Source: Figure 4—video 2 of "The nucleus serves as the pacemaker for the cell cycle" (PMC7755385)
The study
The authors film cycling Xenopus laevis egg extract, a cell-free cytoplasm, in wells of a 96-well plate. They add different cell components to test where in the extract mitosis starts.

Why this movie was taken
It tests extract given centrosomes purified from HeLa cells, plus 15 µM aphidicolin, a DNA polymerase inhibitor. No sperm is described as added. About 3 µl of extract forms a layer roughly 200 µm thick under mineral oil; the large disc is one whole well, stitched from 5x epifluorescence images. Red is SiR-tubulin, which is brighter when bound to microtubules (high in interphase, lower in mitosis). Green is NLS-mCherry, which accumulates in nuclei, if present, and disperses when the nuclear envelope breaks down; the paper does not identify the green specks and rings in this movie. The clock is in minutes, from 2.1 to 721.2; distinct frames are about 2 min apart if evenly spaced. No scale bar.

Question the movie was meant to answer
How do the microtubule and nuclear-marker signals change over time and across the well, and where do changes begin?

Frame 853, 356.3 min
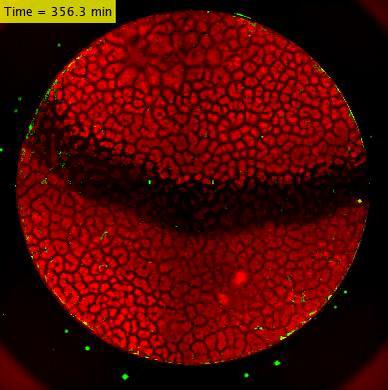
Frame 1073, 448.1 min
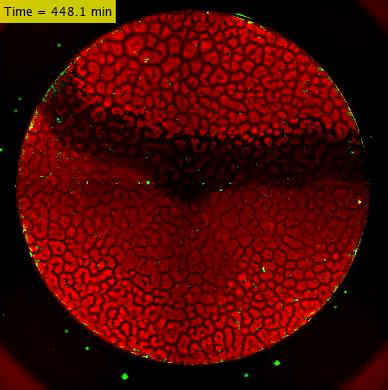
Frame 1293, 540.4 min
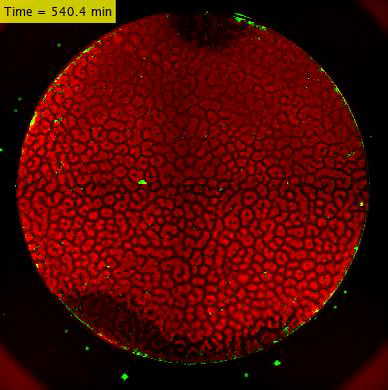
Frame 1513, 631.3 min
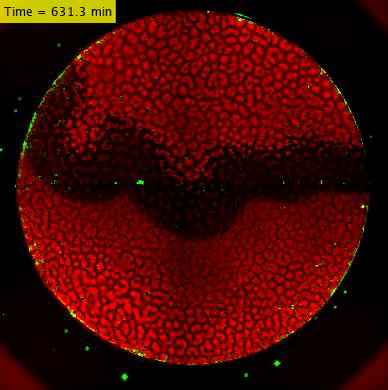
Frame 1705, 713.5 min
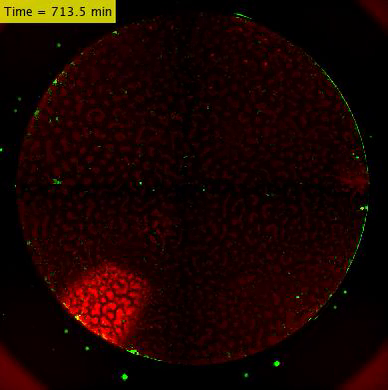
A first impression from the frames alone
Interphase compartments change from separate polygons into a labyrinth of elongated, C-shaped and ring-shaped domains. Seen: until about 270 min compartments are rounded polygons with closed dark borders. From about 331-371 min many become short worms, hooks and rings, some with dim centres, and the dark borders form a maze that stays at a similar spacing through later pulses. The notes describe only shrinking compartments. Known: one centrosome per aster with pruning at contacts should give convex, Voronoi-like tiles. Inference: once centrosomes are dense, neighbouring asters may fuse into shared microtubule bundles, or microtubules may self-organise with an intrinsic wavelength (dynein or PRC1/Kif4A contraction, acentrosomal nucleation), so spacing is no longer set by centrosome number. The plateau in compartment size could then be a pattern-selection length. At 5x, blurring of unresolved small asters could imitate fusion.

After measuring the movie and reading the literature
Crowded cell-like compartments look maze-like in egg extract
In two wells of frog egg extract seeded with centrosomes, the repeatedly dividing cell-like compartments came to look like short worms, hooks and rings instead of separate tiles, with a layout that partly survived each mitosis, but this low-magnification view cannot tell truly joined compartments from small ones overlapping in depth.

The decisive tests could not be made from this movie: no centrosome label, no depth sections, and no size-matched or time-reversed control for worm cutting. What follows is a confirmed appearance with an untested cause.

Egg extract given centrosomes organises into dividing, cell-like compartments. Up to about frame 540 these are polygons with closed dark borders; from about frame 700 they are mixed with bent strips, hooks and occasional rings. Pixel size alone does not explain this: 4 of 4 shrunken versions of two early frames keep 0.31-0.35 of their area in non-convex domains, while 6 of 6 late frames have 0.60-0.72. The contrast depends on scale matching; unshrunken early frames overlap with late ones, and border dead ends can be mimicked by blur.

The maze was clear in 1 of 4 other whole-well movies. In that one, centrosomes without aphidicolin, it resolved into small convex tiles. Phage-DNA extract was ambiguous: closed at first, then 0.60-0.68 as contrast faded. Sperm and centrosome-free wells showed none by eye.

The spacing claim is weak. Density is flat for cycles 8-14, then rises to 72 per 1e4 px; the replicate reaches 104.

Two findings constrain mechanism. Layout is inherited: 6 of 6 neighbouring cycle pairs correlate 0.75-0.76 locally, against 0.16-0.19 for a rotated control, fading over four cycles. And domain number rises from mitotic exit to mid-interphase in 6 of 6 main cycles 11-16, the opposite of fusion then; a later fall leaves late fusion possible. Worms overlap several successors more often than convex domains (121/345 against 19/646), but worms are larger.

Incomplete partitioning is the best reading: simulated tiles with 20-35% of borders missing resemble the movie, with too few rings. Overlaying two closed layers also gives worms, and the right share of rings, but too few domains. The pitch, about 110 um, is below the 200 um layer thickness, so hidden and absent borders cannot be separated at 5x.

The paper pictures the texture (Fig 4K; Fig 4-figure supplement 1B) but the text read does not describe it and says aphidicolin left organisation unchanged. The nearest opened paper, PMC12979205, reports invasion and coarsening in slowed extract, a different form. No maze stage was found in the searches, which cover open titles and abstracts; Cheng and Ferrell 2019 was not opened. Interest is modest.

Count note: observation_details says 7 of 7 late frames; the frames listed there are six, and six is correct.

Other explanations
(a) Depth overlay: two superposed closed Voronoi layers gave non-convex area 0.66-0.72 and, at 60 per layer, 6.6% rings, matching the movie's rings better than missing borders do, but only 17-19 domains per 1e4 px against 38-47. Against: fig4-video1 becomes mostly convex again at similar pixel width, though its layer thickness is unknown and it covers only part of the well. About 35% as main cause.
(b) Blur/compression alone: 1.5 px blur of 170-per-1e4-px closed tiles gave 0.47 non-convex and 91 domains, and blur reproduces the dead-end ratio. Scale-matched real tiles stay more convex. Contributes; about 10% as sole cause.
(c) Aster invasion/fusion within interphase, the first reader's idea: predicts falling domain number. From mitotic exit to mid-interphase it rises in 6 of 6 main cycles 11-16 (e.g. 42 to 61, 48 to 66) and 9 of 9 fig4-video1 cycles 11-19. Evidence the other way: number falls early in cycle 5 of main (37 to 23), falls again late in interphase in most late main cycles (66 to 50 in cycle 15, while contrast drops 0.34 to 0.18), and falls in the last fig4-video1 cycle (84 to 58). So late or slow fusion is not excluded.
(d) Intrinsic wavelength: density is flat for main cycles 8-14 but then rises to 72, and fig4-video1 reaches 104. Not needed, not excluded for a limited period; about 5%.
(e) Acentrosomal asters (PMC12516129): untested here.

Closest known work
PMC12979205 (Nature 2026; keyword passages opened) is nearest: frog-extract asters invade each other and compartments fuse and coarsen when the cycle is slow or arrested. Same: loss of stable borders between neighbouring asters, dependence on cycle length; cycles here also lengthen, about 75 to 150 frames. Different: coarsening to large compartments, not small worms and rings, and here domain number rises to mid-interphase. Left as new: a maze-like stage in crowded centrosome extract with layout memory across mitoses. PMC12516129 (keyword passages opened): centrosome-free compartments with acentrosomal asters in their borders; no dividing maze in the passages read. PMC7755385 (source, opened): compartments divide only with centrosomes. PMC10627822 (not opened, abstract only): dynein-dependent centrosome spacing in enucleated C. elegans embryos. Cheng and Ferrell 2019 was not opened. Two searches aimed at the pattern found no labyrinth report.

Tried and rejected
First segmentation (scale from Fourier peak): confounded by spots inside large compartments and an unstable peak. Border dead ends: separates early from late, but blur and irregular tiles reproduce it, so supporting evidence only. Fixed-scale metric at full resolution: does not separate early from late; only scale-matched frames were used. Strict plateau: rejected. Fusion of separate asters from exit to mid-interphase: rejected for late cycles; late-interphase fusion not excluded. Single-frame compression noise: rejected. Not run, no budget left: size-matched and time-reversed worm-splitting control, and bead persistence inside worms. One script failed on a format error.

